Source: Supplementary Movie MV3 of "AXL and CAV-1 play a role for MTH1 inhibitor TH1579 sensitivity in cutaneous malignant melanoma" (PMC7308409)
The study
MTH1 is an enzyme that removes oxidised nucleotides before they can enter DNA. The authors treat human melanoma cell lines with TH1579 and test what it does to growth, division and survival, including in lines resistant to BRAF inhibitors.

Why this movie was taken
It is one of four movies (MV1 to MV4) of cultured A375 cells (BRAF mutant) or A375VR4 cells (a vemurafenib-resistant subline of A375), with or without low-dose TH1579 (250 or 500 nM in the matching figure). The caption does not give the line or treatment; from the file order this is probably A375VR4 with control treatment (DMSO), but that is not certain. Cells stably express histone H2B-GFP, which labels chromatin, shown here in grey. Single panel. The printed clock runs from 00:00 to 24:00 (read as hours:minutes) over 145 frames, so about 10 min per frame. No scale bar is given.

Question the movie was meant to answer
In this condition, how do the cells go through division, how long does each division take, and what becomes of the cells and their nuclei afterwards?

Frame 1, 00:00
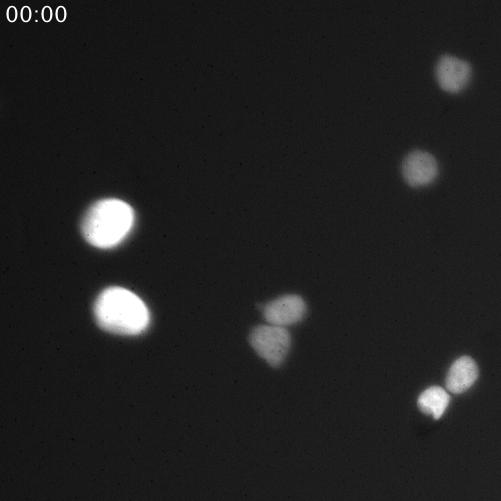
These are human melanoma cells whose BRAF mutation drives constant growth signalling, so an unperturbed cell should cycle about once a day. H2B-GFP is built into nucleosomes, so we follow only the chromatin. When a cell enters mitosis, its chromosomes condense and line up on the spindle, and the spindle checkpoint delays separation until every kinetochore is attached; in unstressed human cells this usually takes under an hour. TH1579 is reported to lengthen mitosis and cause segregation errors. If this is the DMSO control, as the file order suggests, the movie should show the baseline for division time and daughter nuclei.

All eight nuclei are now in interphase: each is rounded or oval with diffuse chromatin, and none shows a metaphase plate or separating chromosomes. They lie largely in pairs of matching brightness, so the touching pairs are probably sisters from recent divisions. The two brightest nuclei are also the largest, perhaps late in the cycle or with extra DNA, but they probably express more reporter and their signal saturates, so brightness cannot report DNA content. One nucleus is notched, and one in the central pair has a small faint projection, possibly a bleb or micronucleus, so nuclear shape is not perfectly regular even at the start.

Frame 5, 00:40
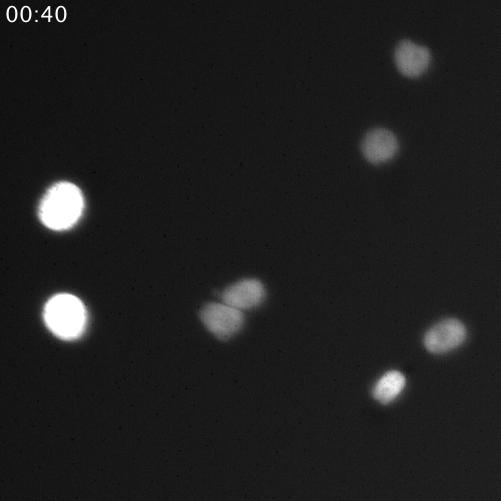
The cells remain in interphase for these 40 minutes, but two pairs are changing. The small pair is splitting up: its nuclei no longer touch and are nearly twice as far apart, well beyond the shift shared by the whole field, which is stage drift rather than migration. One nucleus has grown slightly larger and dimmer, as expected if its cell is spreading and flattening, while the other stays compact and loses its notch. This fits young daughters re-spreading and crawling apart, though their division was not seen.

The two strongly expressing nuclei have become rounder and somewhat smaller in outline. One passes through a notched shape first, so that indentation was a reversible deformation, probably from cytoskeletal forces. Rounding before mitosis could explain the shrinkage, but saturation hides any chromatin condensation.

The faint projection beside the central pair persists, which favours a real bleb or micronucleus. The dimmest pair barely changes.

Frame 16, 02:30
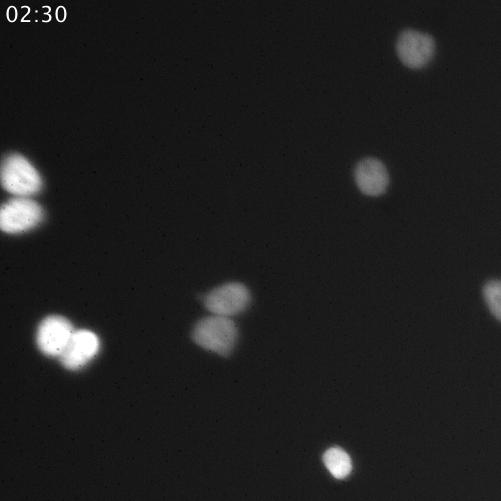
The two strongly expressing cells divide ten minutes apart, which suggests they are sisters, and their rounding and shrinkage at 00:40 now look like late G2 or prophase. The upper cell leads: its smooth nucleus is a ragged prometaphase cluster by 00:50 and a plate by 01:00, and two sets are apart by 01:10. The lower cell is smooth until 00:50, spiky at 01:00, a plate at 01:10 and in anaphase at 01:20. Each therefore went from a smooth nucleus to anaphase within 30 minutes, so the spindle checkpoint was satisfied promptly, consistent with the probable control condition. No bridge or lagging chromosome is visible, though one set is partly out of view and brief errors could be missed.

The sets then swell, draw back together and round up as sister nuclei, probably as chromatin decondenses and daughters re-spread. One pair already shows internal texture.

The compact nucleus travels far, enlarges and dims, then condenses again, probably reversible flattening during migration. Its partner is leaving the field, and the dimmest pair moves apart. The central projection stays at one end of one nucleus; a bleb and a micronucleus touching the nucleus would look alike here.

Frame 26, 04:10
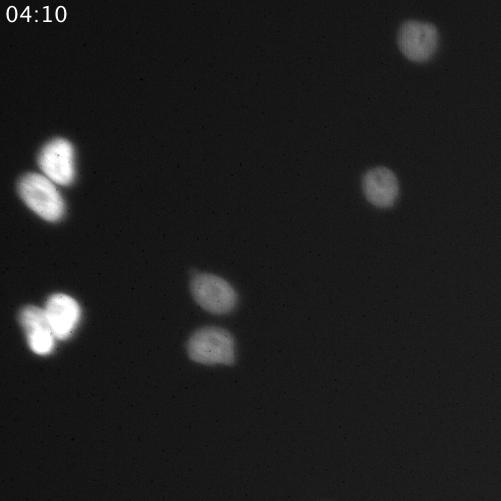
The four new daughters have settled into interphase, probably early G1, nearly three hours after anaphase. None re-enters mitosis or shows nuclear fragmentation, so both divisions have so far yielded two surviving daughters. In the upper pair the nuclei elongate and one shows a clear internal dark area, perhaps a nucleolus, as expected of decondensed chromatin. The sisters part slightly, then touch again as they pivot, so they are motile but have not dispersed.

The lower pair also swings around, but one sister's nucleus becomes narrow and two-lobed. Pressure from its partner or cytoskeletal forces could indent it, yet uneven nuclear reassembly after a missed segregation error remains possible; saturation and overlap hide the detail. No separate micronucleus is visible in these daughters.

The central sisters now stand apart, and the projection keeps to one end of its nucleus as that nucleus turns, so it moves with the cell, as an attached bleb or a micronucleus lying against the envelope would. The compact nucleus became bean-shaped, then left the field, as did its probable partner, so their fates are unknown.

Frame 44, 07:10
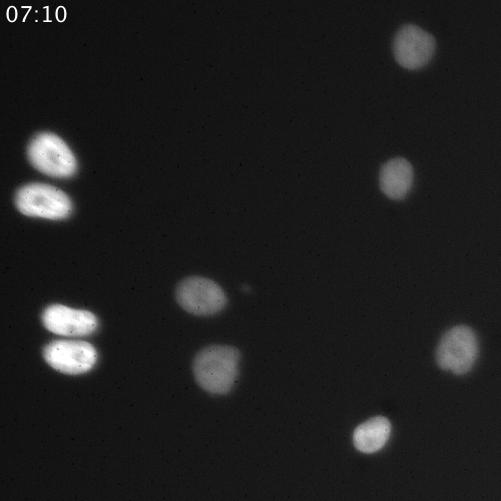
The cells stay in interphase for these three hours: none condenses its chromosomes, and the four daughters are intact nearly six hours after anaphase. Their nuclei enlarge or lengthen and show clearer internal texture, as expected when daughters flatten and chromatin decondenses. Both sister pairs keep pivoting around each other. In the lower pair, the two-lobed nucleus keeps its waist even when its sister presses mainly on one end, which weakens simple squeezing as the cause. The lobes stay joined and the waist becomes shallower, so it is probably remodelling rather than fragmenting.

The central projection shifts around the end of its nucleus and comes away as a faint separate body from about 05:40; by 07:10 the gap is roughly a third of the nucleus's length. It is therefore more likely a micronucleus that had lain against the nucleus, or a bleb that pinched off or hangs on a thin tether. Its cell survives so far.

Two motile cells enter the field. One has a bean-shaped nucleus that rounds to an oval, and may be the compact one returning, though its identity is uncertain.

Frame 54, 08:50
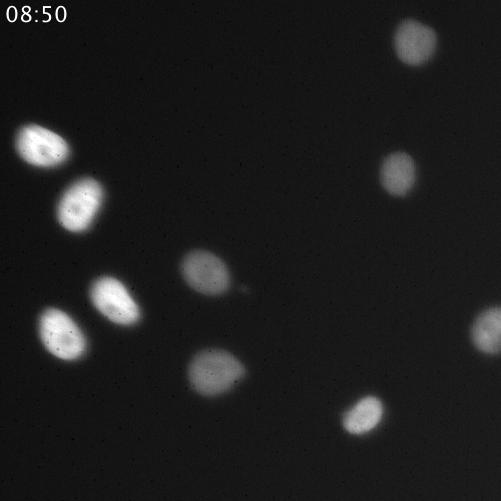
The daughters of both divisions are now parting, six and a half to seven and a half hours after anaphase. The lower sisters separate first: a gap opens between their nuclei from about 07:50 and is clear by 08:20. The upper sisters, briefly apart around 07:30, swivel and press together again until about 08:30, then come apart within 20 minutes. This is probably crawling after cell-cell contact loosens, although H2B-GFP does not show cell edges. No chromatin strand joins either pair, so there is no sign of a persistent bridge. As the lower sisters part, the two-lobed nucleus smooths into an oval with a shallow dent, which favours reversible deformation, partly by its sister, over fragmentation.

No cell enters mitosis. The lower central nucleus draws out a blunt tip by 07:30 and keeps it, probably through cytoskeletal pulling or a weak spot in its lamina. The faint body holds its place while its nucleus moves and turns by about 30 degrees, yet the same end of the nucleus keeps pointing at it at a steady distance. The nucleus is therefore pivoting about that end, as expected if the body is a micronucleus in the same cell or hangs on a thin tether.

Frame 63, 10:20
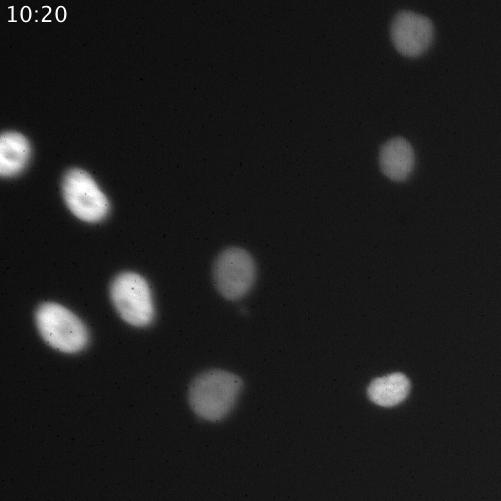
The cells remain in interphase, and all four daughters are intact nine hours after anaphase, with smooth nuclei and internal dark areas that are probably nucleoli. The upper sisters keep dispersing: one is now partly out of the field, while the other swings its long axis through vertical to the opposite tilt. The formerly two-lobed nucleus keeps only a shallow dent, so its deformation has not progressed to fragmentation.

The faint body travels around with the upper central nucleus, keeping to the same end as the nucleus turns by about 60 degrees. This co-rotation makes shed debris unlikely: the body is probably a micronucleus in that cell, or a bleb on a thin tether. The lower central nucleus also carries its blunt tip around, flattening to a corner as the nucleus rounds up, so the tip is probably a local feature of the envelope rather than the result of a fixed external pull.

The motile compact nucleus rounds up, then becomes notched again without condensing, consistent with reversible deformation. The cell at the field edge leaves by 09:40.

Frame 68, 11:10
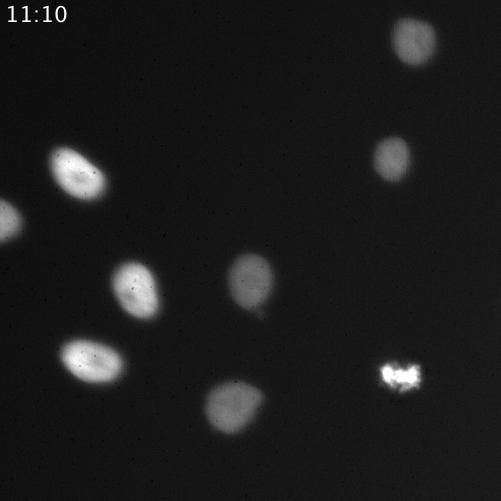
The motile cell with the compact nucleus enters mitosis, the third division of the movie. Its notch disappears as the nucleus rounds up by 10:40, and its chromatin turns granular by 11:00, as expected of prophase condensation. By 11:10 the smooth outline has given way to a small, intensely bright, ragged cluster with two joined lobes. Nuclear envelope breakdown therefore probably fell in those last 10 minutes, and the chromosomes are in prometaphase, gathering toward a plate. No two sets have separated, so the lobes are not anaphase. This start gives a reference for timing the division. It also changes the 10:20 reading: the rounding may have been part of late G2 rather than just passive deformation.

The other cells stay in interphase. One upper daughter leaves the field, and a dimmer nucleus at the edge below it is a different cell, since both are briefly visible. The three remaining daughters are intact nearly ten hours after anaphase. The faint body again meets its nucleus as a tapered tip, supporting a closely associated micronucleus or tethered bleb.

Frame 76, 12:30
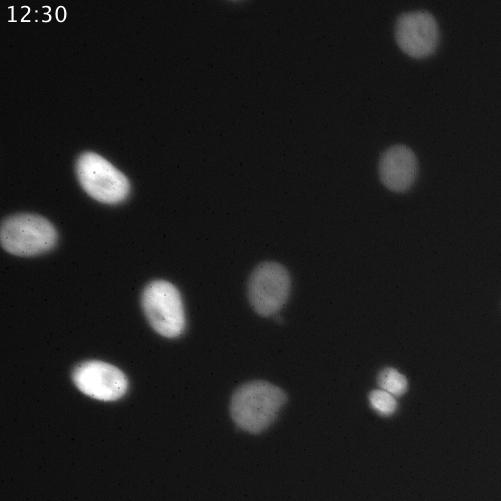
The third division completes promptly. By 11:20 the ragged chromosome cluster has tightened into a metaphase plate, and by 11:30 two compact sets of similar size have separated. Because the envelope probably broke down between 11:00 and 11:10, mitosis up to anaphase took about 10 to 30 minutes. The spindle checkpoint was therefore satisfied without a measurable arrest, as in the first two divisions and consistent with the probable control condition. At 11:30 chromosome arms trail from one side of each set toward the other; a brief bridge there is possible, but by 11:40 the sets are compact and clear of each other.

From 11:50 the sets swell and dim, draw together and become rounded, touching nuclei. Chromatin is probably decondensing in re-forming envelopes while spindle disassembly and daughter re-spreading bring the nuclei back together. H2B-GFP cannot show whether cytokinesis is finished.

The three earlier daughters still in view remain intact eleven hours after anaphase. The faint body keeps to the same pole of its nucleus, supporting close association, and the dimmer motile cell moves almost fully into the field.

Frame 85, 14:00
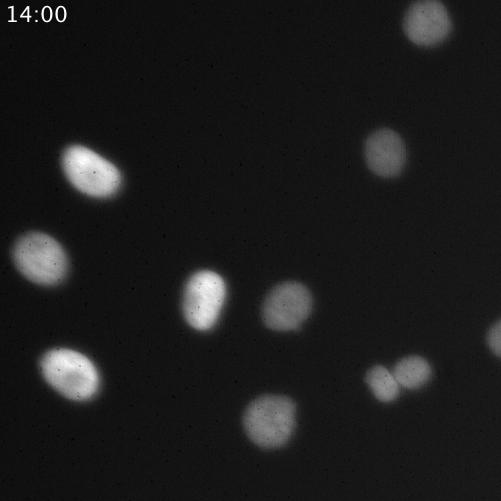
The third pair of daughters settles into early G1: over the two and a half hours since anaphase their nuclei swell and dim, as chromatin decondenses and the cells probably flatten. They stay in contact while the pair pivots, with a narrow gap at about 13:40 closing again by 14:00. No separate micronucleus or chromatin bridge is visible, so this division has so far produced two intact nuclei.

The lower-left daughter of the first divisions shrinks to a compact, saturated nucleus by 12:40 and is drawn to a point at one end by 13:30. Within 10 minutes it is larger, dimmer and textured again. It never forms a plate, so this was probably a brief rounding and re-spreading of the cell, not mitosis. Its neighbour swings upright and moves toward the upper central cell, mostly after 13:30. All three first-division daughters in view remain in interphase, more than twelve hours after anaphase.

The faint body moves in against its nucleus as a small bump and by 14:00 can no longer be told apart from it, as if it had slid over or under the nucleus, again fitting a micronucleus or tethered bleb.

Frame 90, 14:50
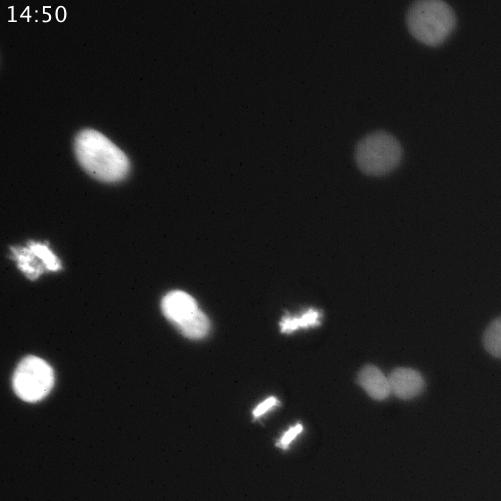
Three cells enter mitosis within half an hour, including both central cells, whose close timing supports their being sisters that have cycled for at least 14 hours. The lower one's chromatin is granular at 14:20, a ragged prometaphase cluster at 14:30, a plate at 14:40 and two parallel, matching sets at 14:50. Envelope breakdown to anaphase therefore took roughly 10 to 30 minutes, so its checkpoint was satisfied promptly; no bridge or lagging chromosome is visible. Its persistent blunt tip did not delay division.

The upper sister follows, condensing by 14:40 and nearing a ragged metaphase by 14:50. Its faint body was already out of sight by 14:10, while the nucleus was still smooth, so its disappearance does not show that it joined the plate; it may be hidden by the chromosomes. The dimmer motile cell at the left is newly in prometaphase, with a bar and loosely gathered chromosomes still to align.

The first-division daughters remain in interphase. One develops a two-lobed waist and another rounds up, probably reversible deformation, although saturation could hide early condensation. The third division's daughters stay touching and enlarge.

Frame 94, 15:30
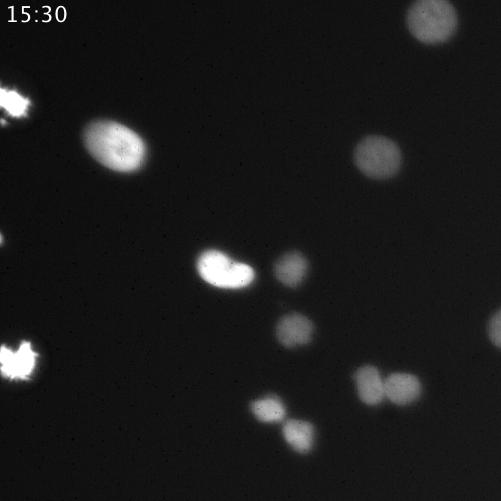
Both central sisters complete mitosis, and a cell born in the first divisions now enters its own. The upper sister forms a tighter plate by 15:00, separates two matching sets by 15:10 and has rounded daughter nuclei by 15:30, so condensation to anaphase took roughly half an hour. In both divisions the two sets carry H2B-GFP totals within about 6% of each other, as expected of equal segregation. The lower sister's sets swell and dim as chromatin decondenses, then move closer, probably as daughters re-spread. No bridge is clear; a barely visible patch between the upper daughters could be micronuclear chromatin, but is too weak to assign.

The lower-left first-division daughter stays smooth until 15:20, then becomes a ragged prometaphase cluster by 15:30, so its rounding at 14:50 was probably premitotic. About 14 hours thus separate its birth at anaphase from its next mitosis. Its bilobed and oval relatives remain in interphase, so progeny are not synchronous.

The motile prometaphase cell left by 15:00, its outcome unseen. Another mitotic cell appears at the upper left edge from 15:20; a small chromatin piece beside it may be unaligned, but the cell is cut off and its origin cannot be told.

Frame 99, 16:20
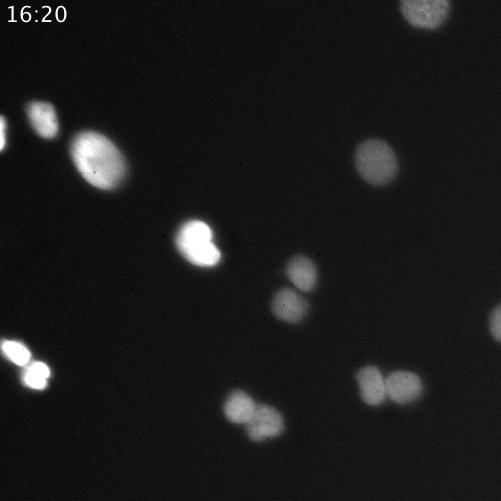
Both cells at the left edge satisfy the spindle checkpoint and divide nearly together. In the first-division daughter, one small chromatin piece lies off the plate at 15:40. It is gone by 15:50, probably because that chromosome reached the plate, and two matching sets are apart by 16:00. Mitosis to anaphase thus took roughly 20 to 40 minutes, and anaphase to anaphase about 14.7 hours. By 16:20 its daughter nuclei touch, one of them notched, perhaps from uneven early reassembly.

The upper cell is a tight bar at 15:40 and a broad, granular disc at 15:50, probably a metaphase plate turned face-on by spindle rotation. One set is visible by 16:00, and a likely sister re-enters at the edge later. Its earlier stray piece probably aligned too, since none is visible at 15:40. Its H2B-GFP total is about a quarter below that of the tracked first-division relatives, so it is more likely an unrelated cell than the daughter that left the field.

The central daughters draw together as they re-spread, with no persistent bridge. A very faint patch stays between the upper pair until about 16:10 and may be micronuclear chromatin. The bilobed cell stays in interphase, its notch deepening without fragmentation.

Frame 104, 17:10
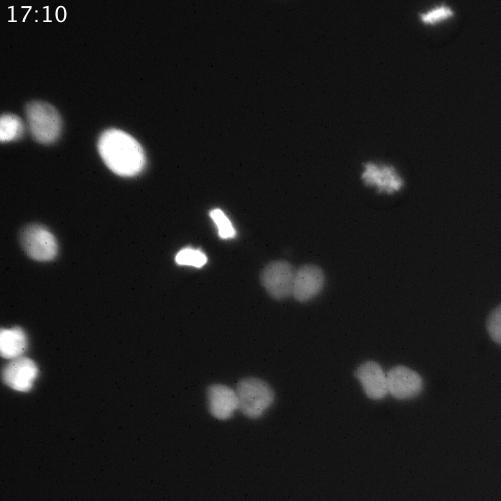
The bilobed first-division daughter divides, and both cells of the dimmest pair enter mitosis. The bilobed cell's chromatin is granular at 16:30, a ragged prometaphase cluster at 16:40 and a plate by 16:50, and two matching sets are apart by 17:00. Envelope breakdown to anaphase thus took about 10 to 30 minutes, and anaphase to anaphase about 15.7 hours. Its deepening notch at 16:20 was therefore probably a late G2 shape. The sets move further apart by 17:10 without a visible bridge.

The dim pair, in view since 00:00, condenses within 20 minutes, which supports their being sisters. The one at the upper edge is in prometaphase by 16:30 and a tight bar by 17:10, either metaphase or one anaphase set with its partner out of view. The other turns granular at 16:40 and gathers scattered chromosomes into a ragged plate by 17:10.

A nucleus enters at the left edge from 16:30, near where the motile prometaphase cell left. It carries about half that cell's H2B-GFP, so it is probably one of its daughters. The large first-division daughter shrinks and brightens, probably rounding before mitosis. A faint separate body now lies beside the upper central daughters and could be the micronucleus persisting through division.

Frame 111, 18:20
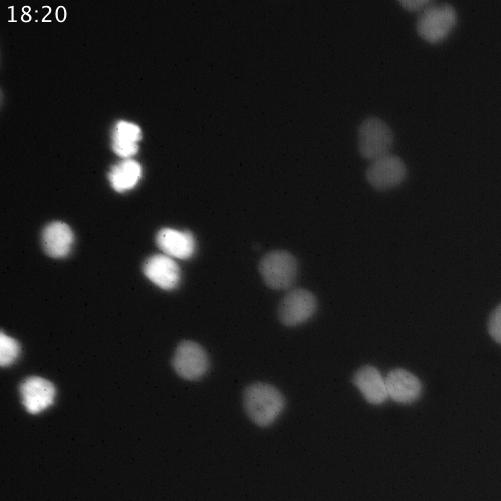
The last first-division daughter still tracked completes mitosis. Its nucleus is smooth at 17:30, its condensed chromosomes form a loose, spiky prometaphase mass at 17:40 and a plate at 17:50, and two sets are apart by 18:00, so the checkpoint was satisfied within about 10 to 30 minutes. Anaphase to anaphase took about 16.8 hours, so the three tracked relatives span roughly 14.7 to 16.8 hours. At 18:00 trailing arms nearly meet on one side. A brief bridge is possible, but none is visible by 18:10. One daughter nucleus is lobed at 18:20, perhaps from early reassembly.

The lower cell of the dim pair separates two parallel sets by 17:20, then its daughters dim and swell quickly as chromatin decondenses. Its probable sister's bar at the upper edge also swells into a nucleus, and a likely daughter appears beside it, so at 17:10 it was probably one anaphase set. The two cells thus divided about 10 minutes apart.

The bilobed cell's daughters draw together and round up, while two older pairs separate. The faint body stays beside one upper central daughter, suggesting that the micronucleus was inherited rather than reincorporated.

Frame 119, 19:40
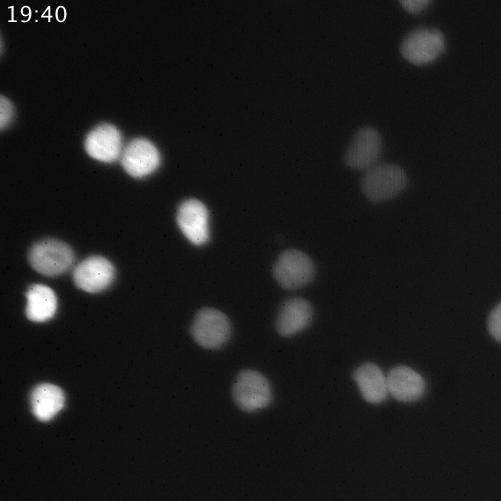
The recent daughters move through early G1: they re-spread and begin to disperse, and no cell enters mitosis. The last first-division relative's daughters lose their lobes and become smooth, larger, rounded nuclei by 19:10, still touching at 19:40. This supports incomplete reassembly as the cause of the lobing at 18:20, and with no strand or lagging piece visible, a persistent bridge is unlikely.

The pair below, the bilobed cell's daughters, separates by 18:50, less than two hours after anaphase, whereas the first pairs took six and a half to seven and a half hours to part. One nucleus elongates as it moves off, while its sister travels the other way and meets a neighbour. That neighbour's nucleus widens and dims between 18:30 and 19:10, revealing a central dark area, probably a nucleolus. Its area grows by about 40% while its total H2B-GFP stays constant, so its chromatin is spreading as the cell probably flattens, rather than being lost.

At the left edge, one daughter of the lower-left cell's 16:00 division bends, then becomes compact and notched without fragmenting. The central sisters part, and the faint body stays near the same upper daughter, consistent with an inherited micronucleus.

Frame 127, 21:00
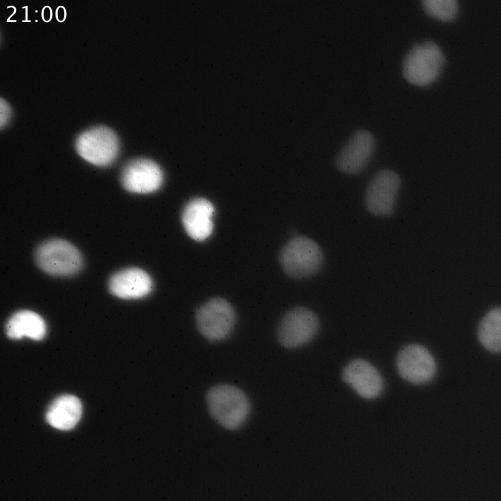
The cells stay in interphase and disperse: none condenses its chromosomes, and three sister pairs lose contact. The dim pair at the right parts by 20:10 and the last first-division relative's daughters by 21:00, each about three hours after anaphase. The pair at lower right, born in the third division at 11:30, opens a gap from about 20:10, after nearly nine hours of almost unbroken contact. How long sisters stay together therefore varies widely, from under two to almost nine hours. Crawling probably pulls them apart, and with no chromatin strand between them, a persistent bridge is unlikely.

The compact nucleus near the left edge loses its notch, is smooth by 20:10 and becomes bean-shaped by 20:20, with a new dent on another side. One of the bilobed cell's daughters also develops a side notch, while its sister leaves its neighbour and narrows to an oval. Changing cytoskeletal forces probably deform these nuclei during migration; neither notched nucleus fragments.

The faint body again lies close against the upper central daughter, supporting an inherited micronucleus or a tethered bleb, and its cell survives.

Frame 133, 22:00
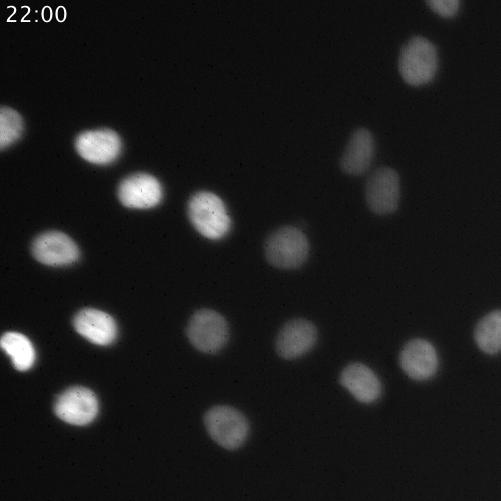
The cells stay in interphase and keep re-spreading and migrating; none condenses its chromosomes, so this is a quiet hour. The side-notched nucleus, a daughter of the bilobed cell and now about five hours past anaphase, still has its dent at 21:10 but is a smooth oval by 21:30. It then becomes slightly larger and dimmer and shows internal texture, as expected if its cell flattens and the same chromatin spreads over a wider area. The lower-left nucleus enlarges more clearly and also dims. This supports reversible deformation rather than a lasting nuclear defect.

The compact nucleus at the left edge loses its notch by 21:30, then becomes bean-shaped again by 22:00 as it moves outward, without fragmenting. The oval nucleus beside it travels toward the lower left, probably by crawling.

The faint body shifts to the other side of the upper pole of its central nucleus as that nucleus moves, which again favours a micronucleus inside that cell or a tethered bleb over debris.

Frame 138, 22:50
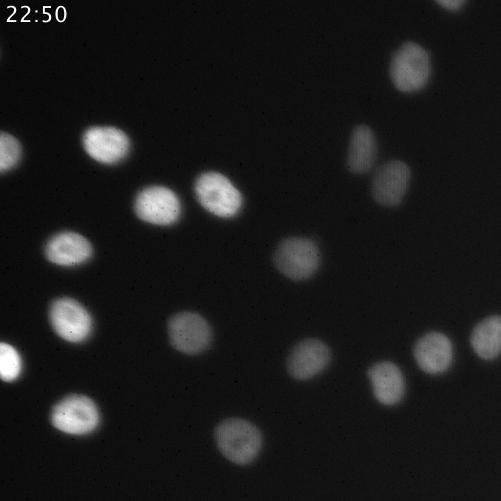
The cells stay in interphase: no nucleus condenses its chromosomes or fragments. This is expected, because the tracked relatives needed 14.7 to 16.8 hours from anaphase to anaphase, while the central daughters are only about 8 hours old and even the third division's daughters about 11. With a cycle this short, the older cells may already be replicating DNA, which H2B-GFP cannot show.

The cells keep migrating individually. Two dim central nuclei move clearly further apart, while two bright nuclei at upper left close most of their gap. The oval nucleus near the left edge, flat-sided at 22:10, swings upright, then broadens and dims by 22:50 with a darker centre, probably as its cell flattens. Its compact neighbour keeps a shallow dent at 22:30 but has a smooth visible outline by 22:50, when it is half out of the field, again fitting reversible deformation. A lower-right nucleus turns upright and gains a blunt corner, probably from cytoskeletal pulling.

The faint body now shows only as a corner on its nucleus, consistent with close association.

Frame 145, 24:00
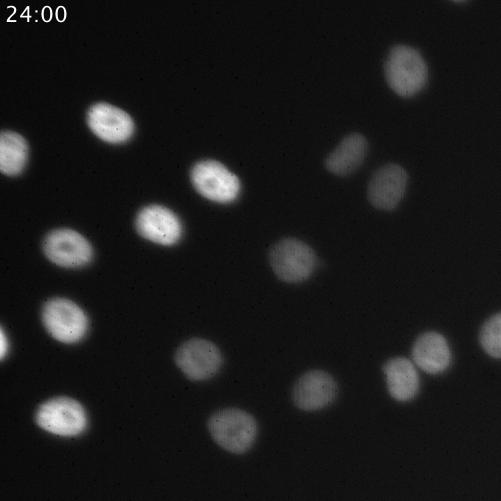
The cells stay in interphase to the end of the movie: none condenses its chromosomes, and no nucleus fragments. The last tracked relative's daughters are only about six hours past anaphase and the third division's about twelve and a half, so this quiet fits cycles of 14.7 to 16.8 hours. Contacts are transient as the cells crawl: the two bright nuclei that had drawn together move apart again, while the third division's daughters at lower right, separated earlier, now touch. The oval nucleus near the left edge stays broad and shows a clearer dark centre, probably a nucleolus in a flattened cell. A dim nucleus at the right tilts and bends slightly, probably under cytoskeletal force.

The faint body reappears as a small bump, shifted around its nucleus, supporting a persistent micronucleus or tethered bleb in a surviving cell.

Overall, the divisions seen from condensation to anaphase met the checkpoint within about 10 to 40 minutes and gave intact daughters, and no death was seen. This fits the probable control condition, though it cannot establish treatment or cell line; cells leaving the field have unknown fates.

